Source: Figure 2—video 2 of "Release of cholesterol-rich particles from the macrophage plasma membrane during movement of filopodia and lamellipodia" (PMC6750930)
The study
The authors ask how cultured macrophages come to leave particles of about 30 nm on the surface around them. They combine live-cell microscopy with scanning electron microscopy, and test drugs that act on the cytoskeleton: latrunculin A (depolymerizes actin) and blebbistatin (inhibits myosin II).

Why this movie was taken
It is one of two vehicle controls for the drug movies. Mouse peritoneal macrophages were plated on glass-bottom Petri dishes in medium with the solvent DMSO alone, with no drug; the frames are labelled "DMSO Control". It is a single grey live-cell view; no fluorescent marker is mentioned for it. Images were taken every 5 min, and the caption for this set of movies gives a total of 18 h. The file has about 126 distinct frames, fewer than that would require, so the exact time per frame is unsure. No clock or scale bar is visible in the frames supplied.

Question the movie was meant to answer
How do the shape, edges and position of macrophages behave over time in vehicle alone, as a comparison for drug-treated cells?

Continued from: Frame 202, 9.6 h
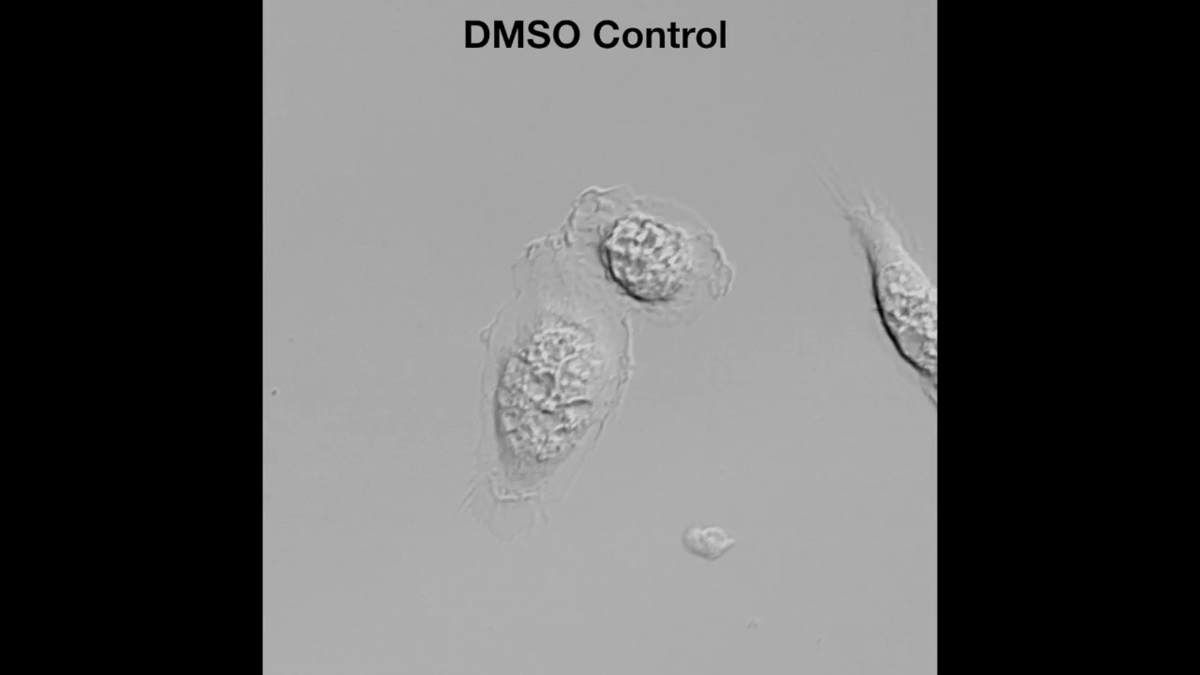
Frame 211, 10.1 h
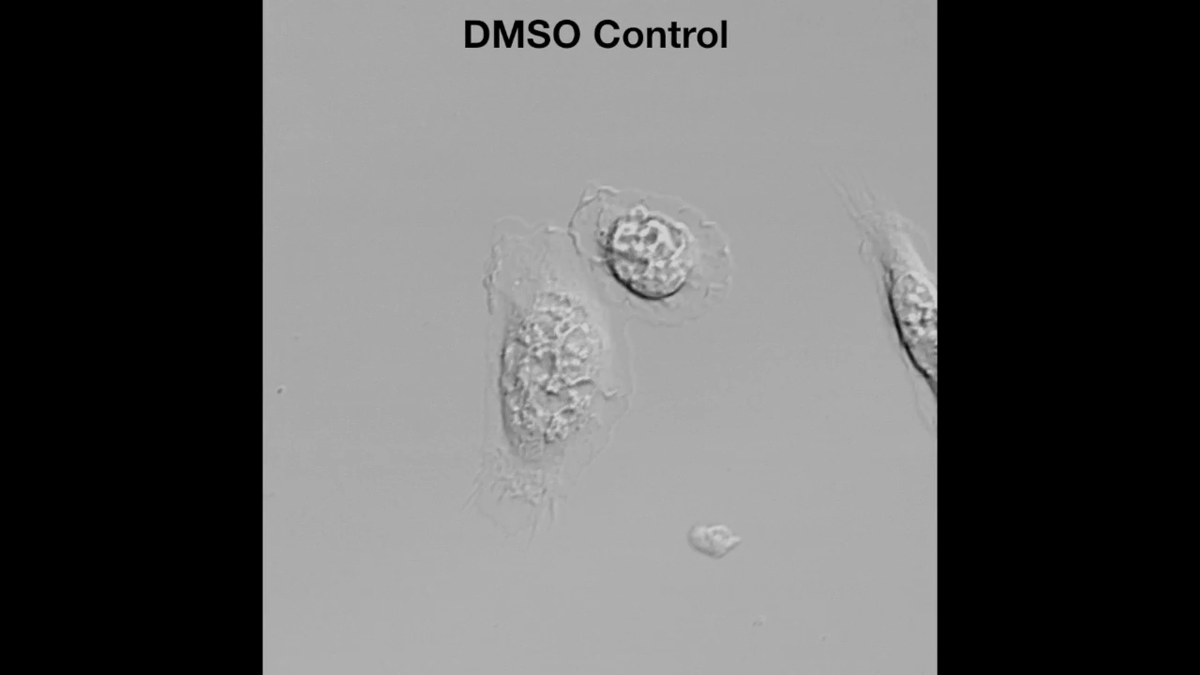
The lower macrophage is repolarizing toward its old front, and its body now begins to follow. The folds along both flanks flatten by 9.8 h as a broad, thin sheet spreads at that end, mainly on the side angled away from the neighbour. Its margin lifts into folds at 9.9 h and is largely flat again by 10.1 h, leaving a squared-off lamella. Actin growth is probably favoured where the edge is free, as in the earlier turn. The vesicle-filled mass shifts modestly forward, while the folded rear edge breaks up into fine texture and streaks. The rear therefore seems to be thinning and still partly tethered, so this is not yet a complete crawling step.

The third macrophage keeps moving out of view. Brief ruffling at its rear at 9.8 h does not stop the tail following, and long strands remain behind it, with new fringes along its flank.

The rounded macrophage flattens its folded skirt into a more even ring, without travelling.

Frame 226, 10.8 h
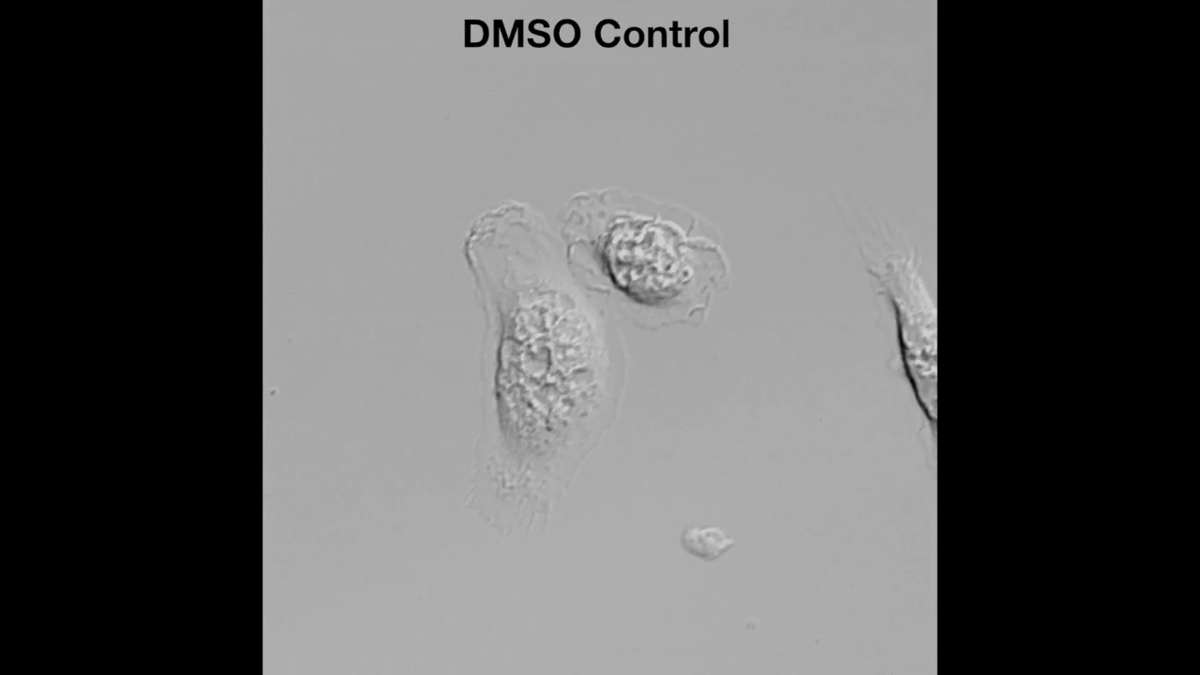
The lower macrophage is steering its rebuilt front away from the rounded neighbour, while its body only creeps after it, at less than half the pace seen up to 10.1 h. Its squared lamella narrows into an angled lobe by 10.5 h, broadens at 10.6 h, then ends as a rounded front rimmed with folds. The free corner gains ground while the margin beside the neighbour draws in, as in the first turn, so actin assembly is probably sustained best where the edge is unobstructed. Folds on the neighbour-facing flank smooth out, suggesting that ruffling is concentrating at one end. The rear streaks persist, so tethering may still slow the body.

The third macrophage keeps crawling, its body and rear advancing together. Its rear end gathers into a small clump at 10.6 h, then frays into comb-like streaks by 10.8 h, consistent with contraction against adhesions that release unevenly.

The rounded macrophage raises its flattened skirt into folds again without travelling, so that flattening was transient.

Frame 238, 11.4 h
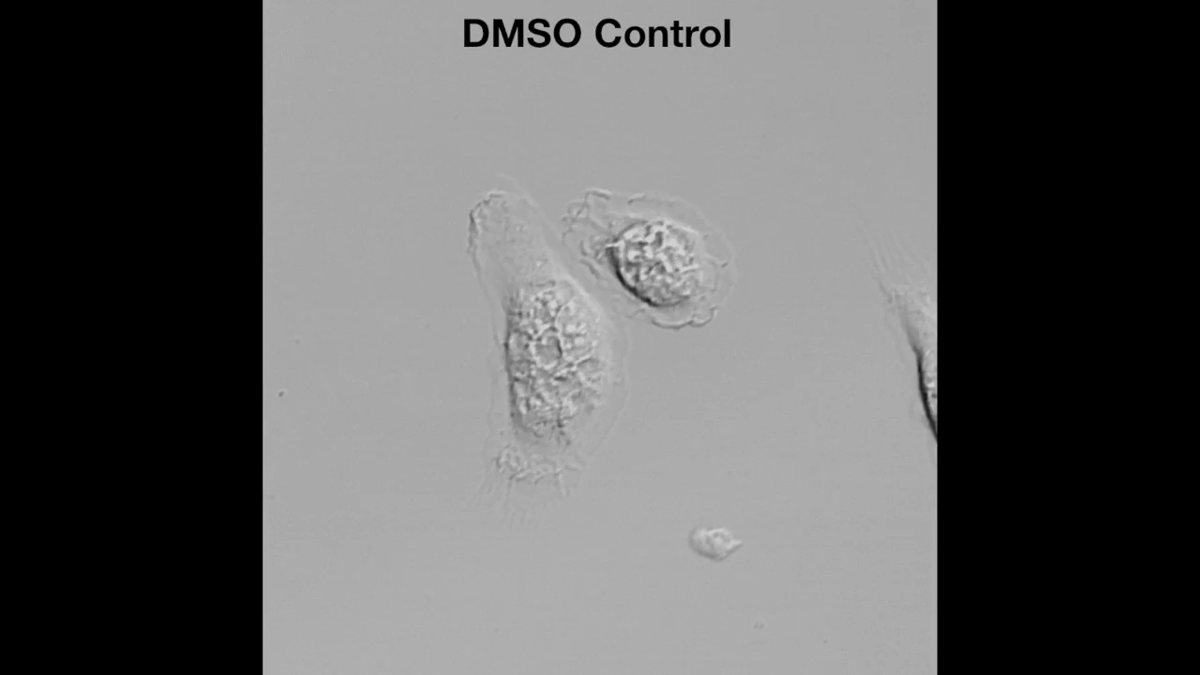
The lower macrophage is now drawing its rear forward as well, while its body continues the slow creep seen up to 10.8 h behind the rebuilt front. The rear edge gathers into a folded, comb-like rim at 11.0 h, then shifts toward the body, leaving fine streaks where the thin sheet had been. The vesicle mass advances by a small fraction of its length. Myosin II is probably pulling against rear adhesions that are only partly yielding.

The front advances slightly while narrowing. Folds line its neighbour-facing edge at 11.0 h, and by 11.4 h a very thin sheet extends beyond the folded tip. A round vesicle in the lamella at 11.0 h may be a macropinosome, fluid enclosed by a closing ruffle as macrophages are known to do (PMC9630563). Similar vesicles lie at the lamella's base by 11.1 h, as if carried inward, but neither formation nor transport is resolved.

The third macrophage still moves out of view, its rear following steadily from long, persistent strands. The rounded macrophage alternates flat skirt with raised folds, without clear travel.

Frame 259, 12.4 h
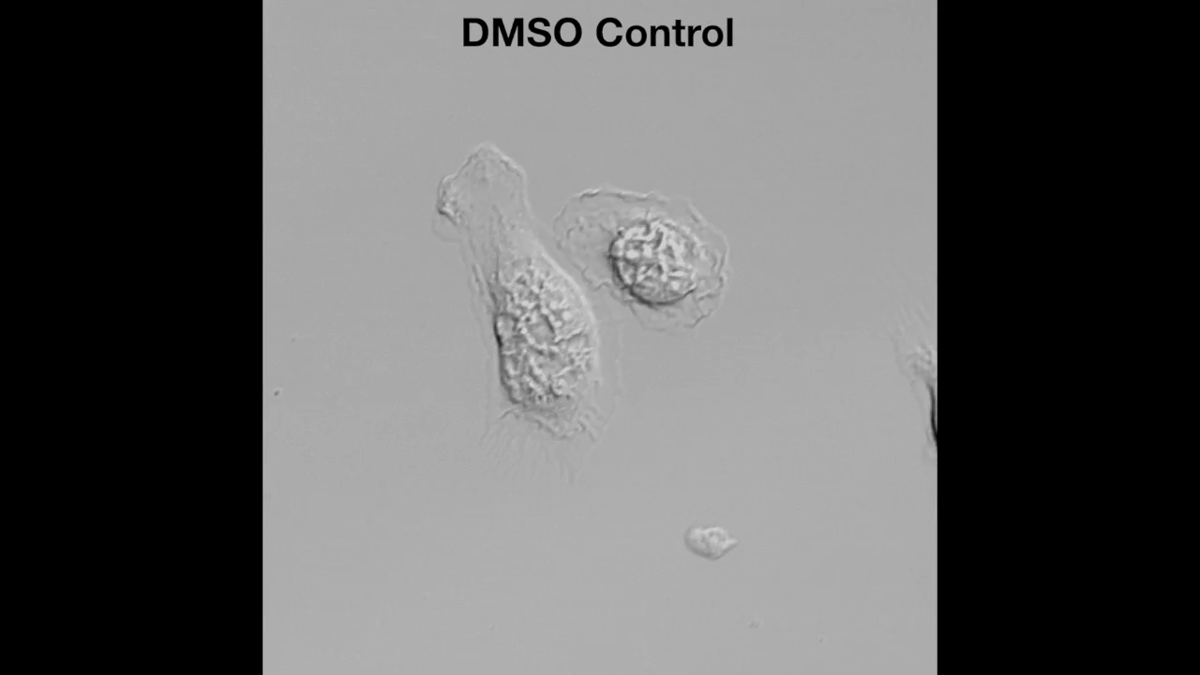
The lower macrophage is now advancing front, body and rear together, the nearest it has come to a complete crawling step. Its front hardly gains ground until about 11.9 h, alternating between thin sheet and folds while ruffles line the free flank. It then lunges past its old limit, mostly between 12.0 and 12.2 h, ending in a clumped ruffle with a very thin sheet beyond it. By 12.4 h this opens into a rounded lamella on a narrower neck, angled away from the neighbour.

The comb-like rear rim is already closing on the body before the lunge and keeps moving afterwards, whereas the vesicle-filled body speeds up once the front has lunged. The rear was therefore yielding first, and new adhesions under the front probably then gave myosin II firmer purchase to bring the body along. Fine streaks remain over the vacated ground, so release still appears to leave tethered membrane.

The third macrophage's rear has nearly left view, its strands still trailing. The rounded macrophage ruffles, then evens out its skirt without travelling.

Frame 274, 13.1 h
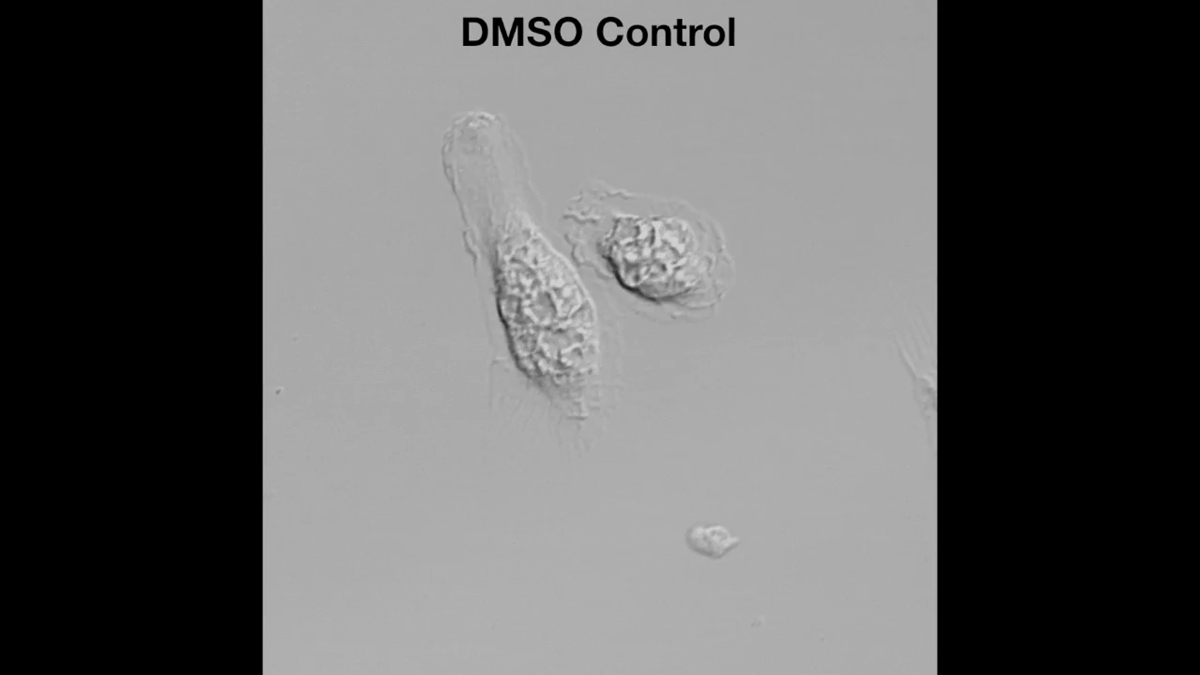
The lower macrophage is now crawling in earnest, with its front leading and body and rear following. A very thin sheet reaches beyond the clumped tip at about 12.5 h, folds back to a ruffled margin by 12.7 h, spreads again toward the free side at 12.8–12.9 h, and then narrows to a rounded, folded tip that holds its ground. The vesicle-filled body advances throughout, whether the front is a flat sheet or folded, and rather faster towards the end. Contraction therefore probably works continuously against a front that has already gripped, rather than waiting for each new sheet.

The body narrows and the rear draws to a taper, leaving streaks over vacated ground. The farthest streak ends fade or shorten, so some tethers have probably detached or become too thin to see, while others persist.

The rounded macrophage's body becomes less round and broadens within its ruffling skirt, but does not clearly travel. The third macrophage's rear slips almost out of view, its strands still anchored.

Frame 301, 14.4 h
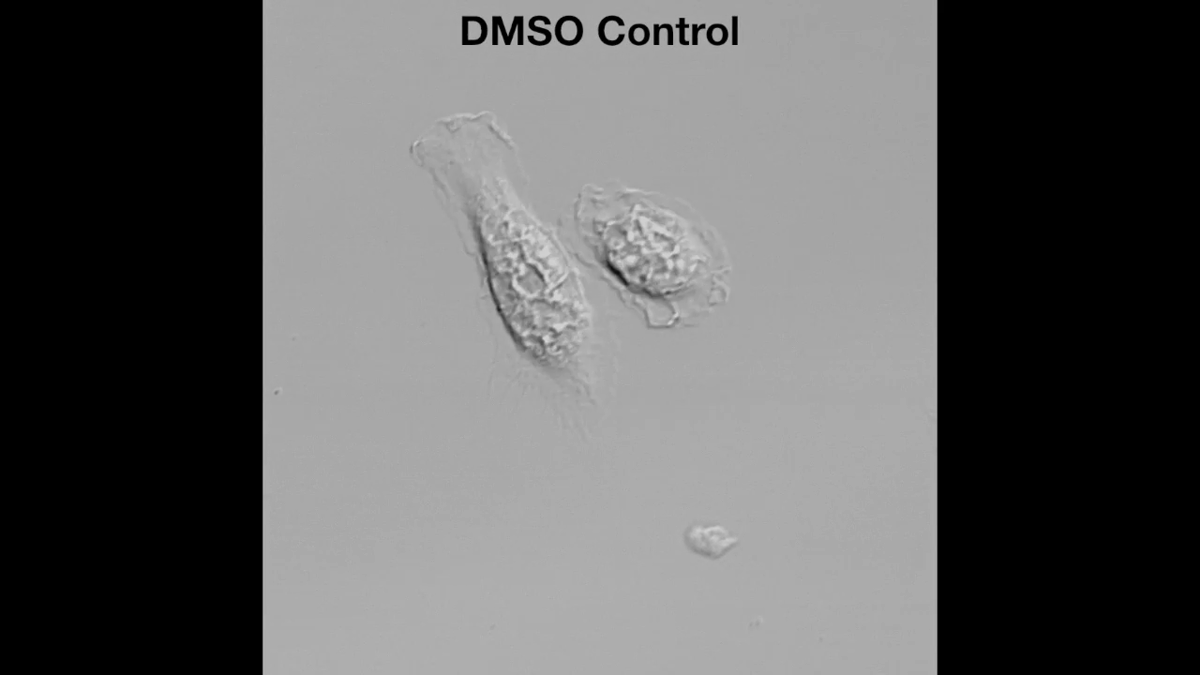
The lower macrophage is steering toward its free side, and its crawl slows as successive trial sheets from its front fail to last. A very thin sheet reaches ahead of the tip at 13.4 h and is gone by 13.5 h, when the lamella bends toward the free side. At 13.7 h a very thin rounded lobe spreads that way; it is gone by 14.0 h, its place marked by a folded edge. Neither sheet probably formed lasting adhesions. By 14.4 h the front has fanned out broadly, rimmed with folds, no farther forward than at 13.1 h. The vesicle-filled body keeps its earlier pace until about 13.8 h, then almost stops, and becomes slimmer. A thin, streaked tail stays behind it, so rear adhesions are probably holding again while myosin II pulls.

The third macrophage has left view. Its last strands shorten and fade from 13.5 h and are gone by 14.4 h, so these tethers do not all persist visibly; they may have detached, been pulled in or thinned.

The rounded macrophage flattens its skirt at 13.5 h, then raises folds again, including a looped one by 14.4 h, without travelling.

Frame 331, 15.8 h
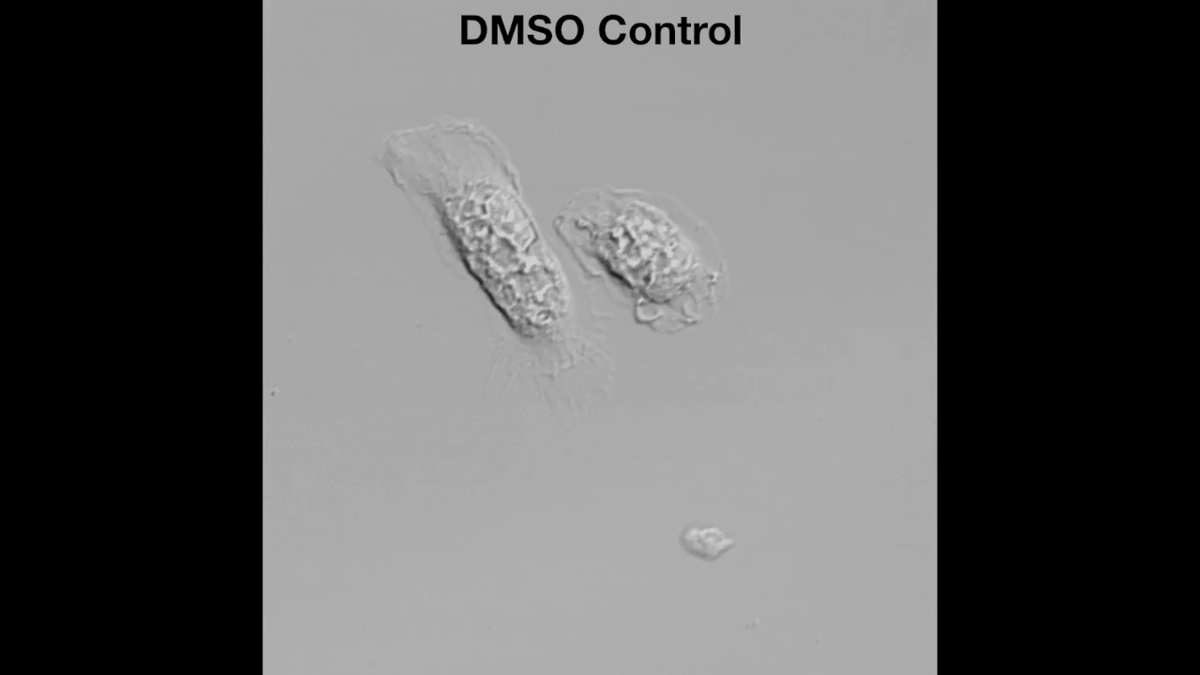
The lower macrophage is bringing its body up behind a front that keeps swinging toward the free side, so the crawl that slowed by 14.4 h resumes modestly. Its lamella rounds out and shifts sideways by 15.1 h. Very thin lobes also break out repeatedly along its free flank: a small one at 14.9 h, a larger one beside the front at 15.2 h, and the widest at 15.5–15.6 h, when the front's own folds fade. Each has largely gone within one or two views, and by 15.8 h the front is broad and fold-rimmed again. Actin assembly probably bursts out along this flank again and again, but the sheets do not hold.

The vesicle-filled body advances into the lamella's base, shortening the neck, and its rear draws in to a small folded rim among comb-like streaks. Short parallel streaks line the neighbour-facing flank too, faint at first and clear by 15.1 h, probably retraction fibres left as that side withdraws with the turn.

The rounded macrophage extends its skirt somewhat toward the crawling cell and raises looped folds on another side, while its body lengthens slightly without clear travel.

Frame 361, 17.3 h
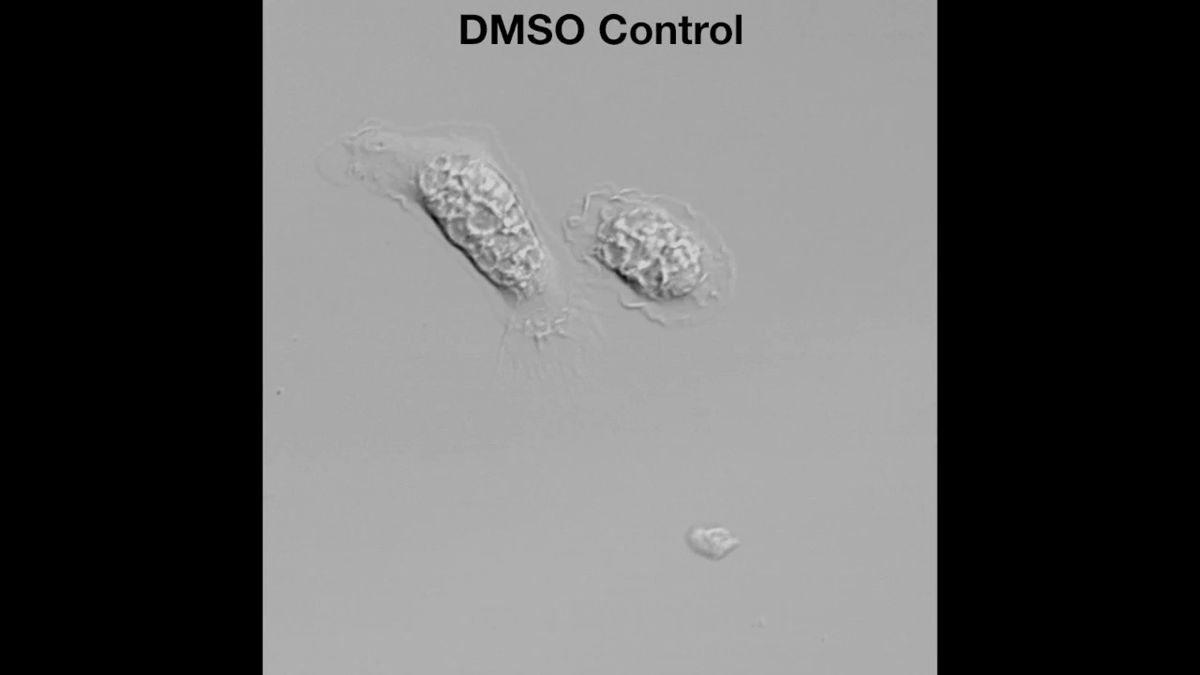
The lower macrophage is completing its turn toward the free side, so its front now points at a sharp angle to the body's long axis. The front works by repeated trial: another very thin, broad sheet spreads along the free flank at about 16.0 h, much like the one at 15.6 h, shrinks by 16.1 h and is replaced by a folded corner by 16.3 h. The front then alternates between sheet and folds, gaining little until after 16.8 h. By 17.3 h it reaches farthest, with a thin lobe beyond a clumped ruffle, as in the 12 h lunge. Whether this lobe grips is not yet known.

The vesicle-filled body advances fairly steadily throughout, and the comb-like rear rim follows, so myosin II is probably pulling against yielding adhesions. The farthest rear streaks fade, while fresh ones radiate from the neighbour-facing flank as that side withdraws.

The rounded macrophage gathers a ruffled clump toward its departing neighbour at 16.8 h, soon dispersed. Its body becomes rounder again, without travel.

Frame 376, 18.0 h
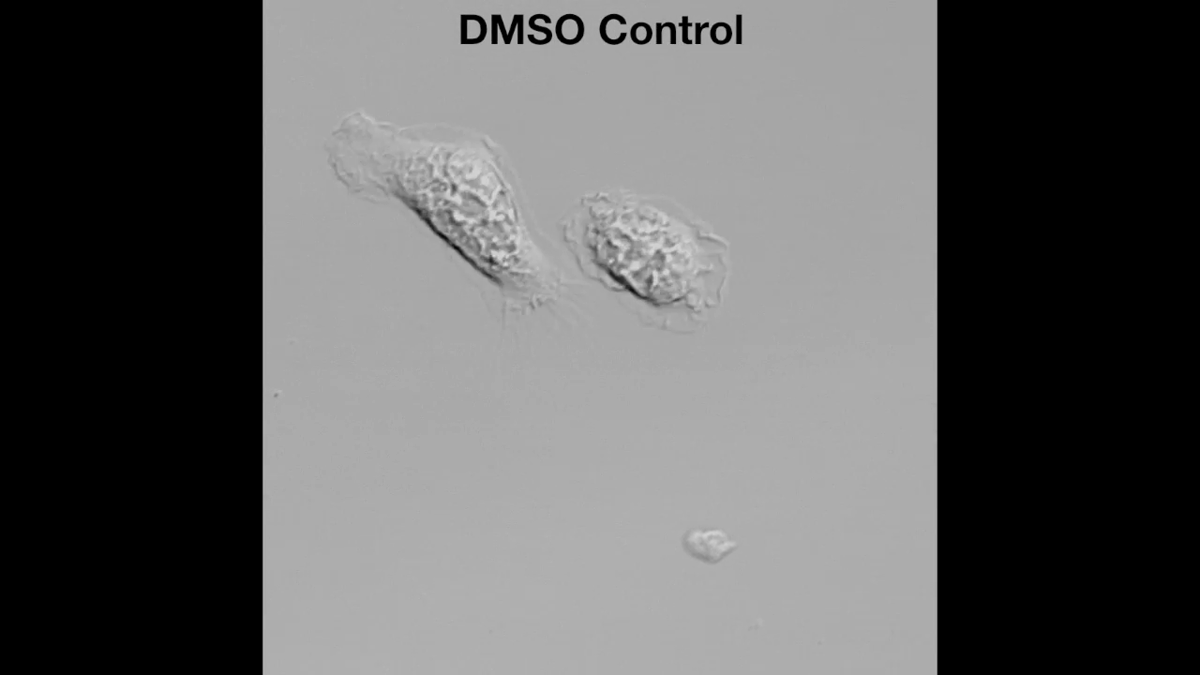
The lower macrophage loses its exploratory lobe but keeps crawling, answering the question left at 17.3 h. The thin lobe is gone by 17.5 h, leaving a folded margin, so it probably did not grip firmly. The front narrows and stalls until about 17.8 h, then fans out into a broad, fold-rimmed lamella by 18.0 h, still just short of the lobe's earlier reach.

Its vesicle-filled body meanwhile moves into the lamella's base and the rear rim closes up behind it, so myosin II is probably pulling against adhesions that are yielding. The rear streaks shorten and fade, while others still radiate from the neighbour-facing corner.

The rounded macrophage broadens from a compact body at 17.5 h and raises looped folds on the side away from its neighbour, without clear travel.

In vehicle alone, then, ruffling is constant, crawling is intermittent, and withdrawing edges leave streaks that fade; particle formation itself remains unresolved here.

